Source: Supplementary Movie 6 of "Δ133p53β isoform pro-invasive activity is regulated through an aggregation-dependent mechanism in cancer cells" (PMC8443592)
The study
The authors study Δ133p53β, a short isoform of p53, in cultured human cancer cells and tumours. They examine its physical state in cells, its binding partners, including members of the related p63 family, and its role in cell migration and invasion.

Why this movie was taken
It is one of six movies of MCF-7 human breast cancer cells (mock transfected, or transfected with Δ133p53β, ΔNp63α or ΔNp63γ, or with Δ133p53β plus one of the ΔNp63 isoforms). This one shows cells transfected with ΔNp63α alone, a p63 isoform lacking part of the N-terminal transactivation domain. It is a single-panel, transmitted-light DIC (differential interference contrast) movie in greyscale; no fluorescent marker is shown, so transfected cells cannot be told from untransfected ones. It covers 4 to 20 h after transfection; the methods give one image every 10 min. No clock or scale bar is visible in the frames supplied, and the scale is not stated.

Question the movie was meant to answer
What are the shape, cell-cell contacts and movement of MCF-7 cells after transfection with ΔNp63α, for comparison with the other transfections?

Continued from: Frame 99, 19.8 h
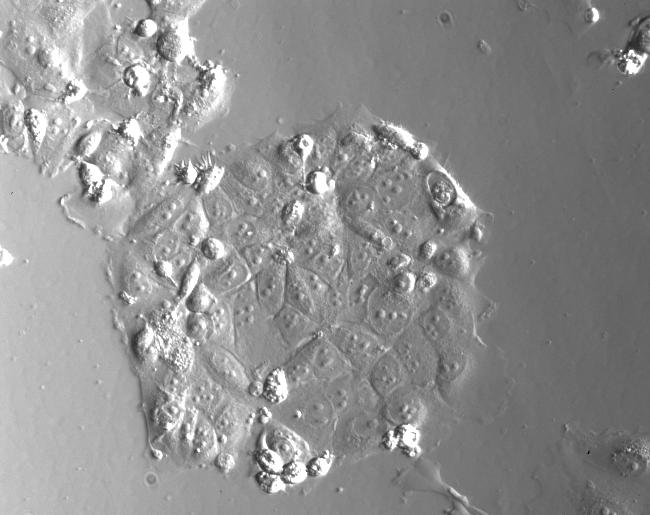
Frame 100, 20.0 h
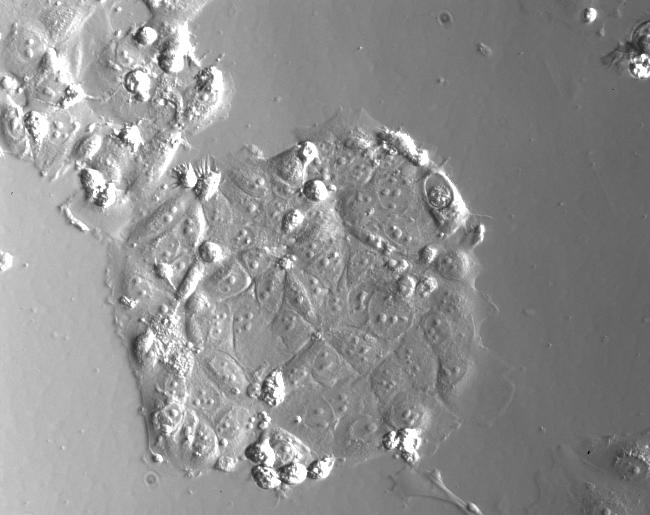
The left-side division is now completing: its two daughters, side by side at 19.8 h, have mostly sunk to sheet height by 20.0 h with no gap around them. This strengthens the reading of cytokinesis followed by renewed spreading.

Free edges meanwhile shorten. On the upper rim, a border cell near the tethered body draws in its thin lamella, leaving a straight, tense edge and a thicker cell behind it. The upper-right border also pulls inward on retraction fibres, consistent with actomyosin tension exceeding matrix adhesion. The border cell there still surrounds the granular body, now in a clear oval space, possibly cell-in-cell engulfment or a large vacuole; DIC cannot decide. The interior rosette and the first sphere persist.

Below the island, the spindle's lamella stays broad and reaches the cluster at the lower-right border, while its tail narrows to thin strands. A lone cell is thus spreading toward the island and may be touching it; contact cannot be confirmed in DIC. Islands end cohesive, with no visible scattering, but ΔNp63α's contribution cannot be read from this field alone.

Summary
MCF-7 cells form epithelial islands in which border protrusion and matrix adhesion work against junctional and cortical tension. In other work, E-cadherin and actomyosin supply this balance; DIC shows only its mechanical outcome. At 4.0 h the central island is a flat, continuous sheet linked to a neighbouring colony. Over 16 h its cells divide, contract and respread while the sheet stays closed. Cells round, split and sink back, very likely mitoses absorbed without gaps, with splits at about 5.0, 6.9, 10.0, 10.5, 15.5, 17.4 and 19.8 h in the island and 6.6, 11.9 and 19.2 h in the neighbouring colony. Others are probable at 10.1, 17.4–17.6 and 18.4 h, so the activity in the upper middle at 16.8–17.6 h is mainly a cluster of divisions around a dying or extruding cell. Other cells contract into compact bodies that never divide, and wedge-shaped neighbours converge on several of them (13.2–14.2 h). The upper-right lamella withdraws onto retraction fibres (16.1–16.6 h) while the lower-right one stays out, and the right margin advances by about one rounded-cell diameter overall. By 20.0 h many more raised bodies sit on or in the sheet, and the neighbouring colony looks strained and partly retracted.

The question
The movie answers the descriptive question well, but the comparison only partly. Cells are mostly flat and polygonal or wedge-shaped and tightly apposed throughout, with growing numbers of rounded cells. Contacts rearrange without lasting gaps in the central island. Movement is mainly local: neighbours shift and border lamellae cycle, but no cell visibly leaves an island. Individual motility comes from cells outside it: one creeps in from the lower-right corner from about 11 h, and another probes from below at 14.2–15.6 h and again from 18.4 h, reaching the island's border by 20.0 h. This argues against overt scattering here. The mock movie also shows a cohesive, dividing island, so cohesion cannot be credited to ΔNp63α. Two things differ. Cell-covered area grows less here (about 43 to 51% of the field, against 48 to 67% in mock), and bright raised material rises from about 3.5 to 6.2% of the cell area, while in mock it falls from 4.1 to 2.9%. It also rises with ΔNp63γ, whose field opens gaps. These are single fields with different starting colonies, so they suggest, but do not establish, weaker spreading or adhesion. In MDA-MB-468 breast cancer cells, ΔNp63α does reduce adhesion, within about 9 h of induction (PMC5057421). Replicate fields and identified transfected cells are needed.

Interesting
First, a border cell at the upper right encloses a granular body in a ring-shaped space from 17.4 h, and the enclosure persists to 20.0 h. This could be cell-in-cell engulfment or a large vacuole. MCF-7 cells can undergo entosis, described mainly without matrix attachment (PMC12524069). Confidence is low to moderate; confocal stacks with membrane, nuclear and LAMP1 markers would distinguish them.

Second, wedge-shaped cells repeatedly converge on shared points, sometimes beneath a compact body (13.2–14.2 and 20.0 h). The pattern is clear, but its link to extrusion is only moderately supported, since a rosette already exists at 4.0 h. Imaging E-cadherin, myosin and a caspase reporter, with myosin inhibition, would test it.

Third, compact bodies accumulate while the sheet stays closed and keeps dividing, the opposite trend to the mock field. This could reflect ΔNp63α, plasmid or transfection stress, phototoxicity or field-to-field variation. The trend is fairly secure, the cause unknown. Counting rounding, division and death against mock, empty-plasmid and unilluminated controls, with a co-expressed transfection marker, would separate these.

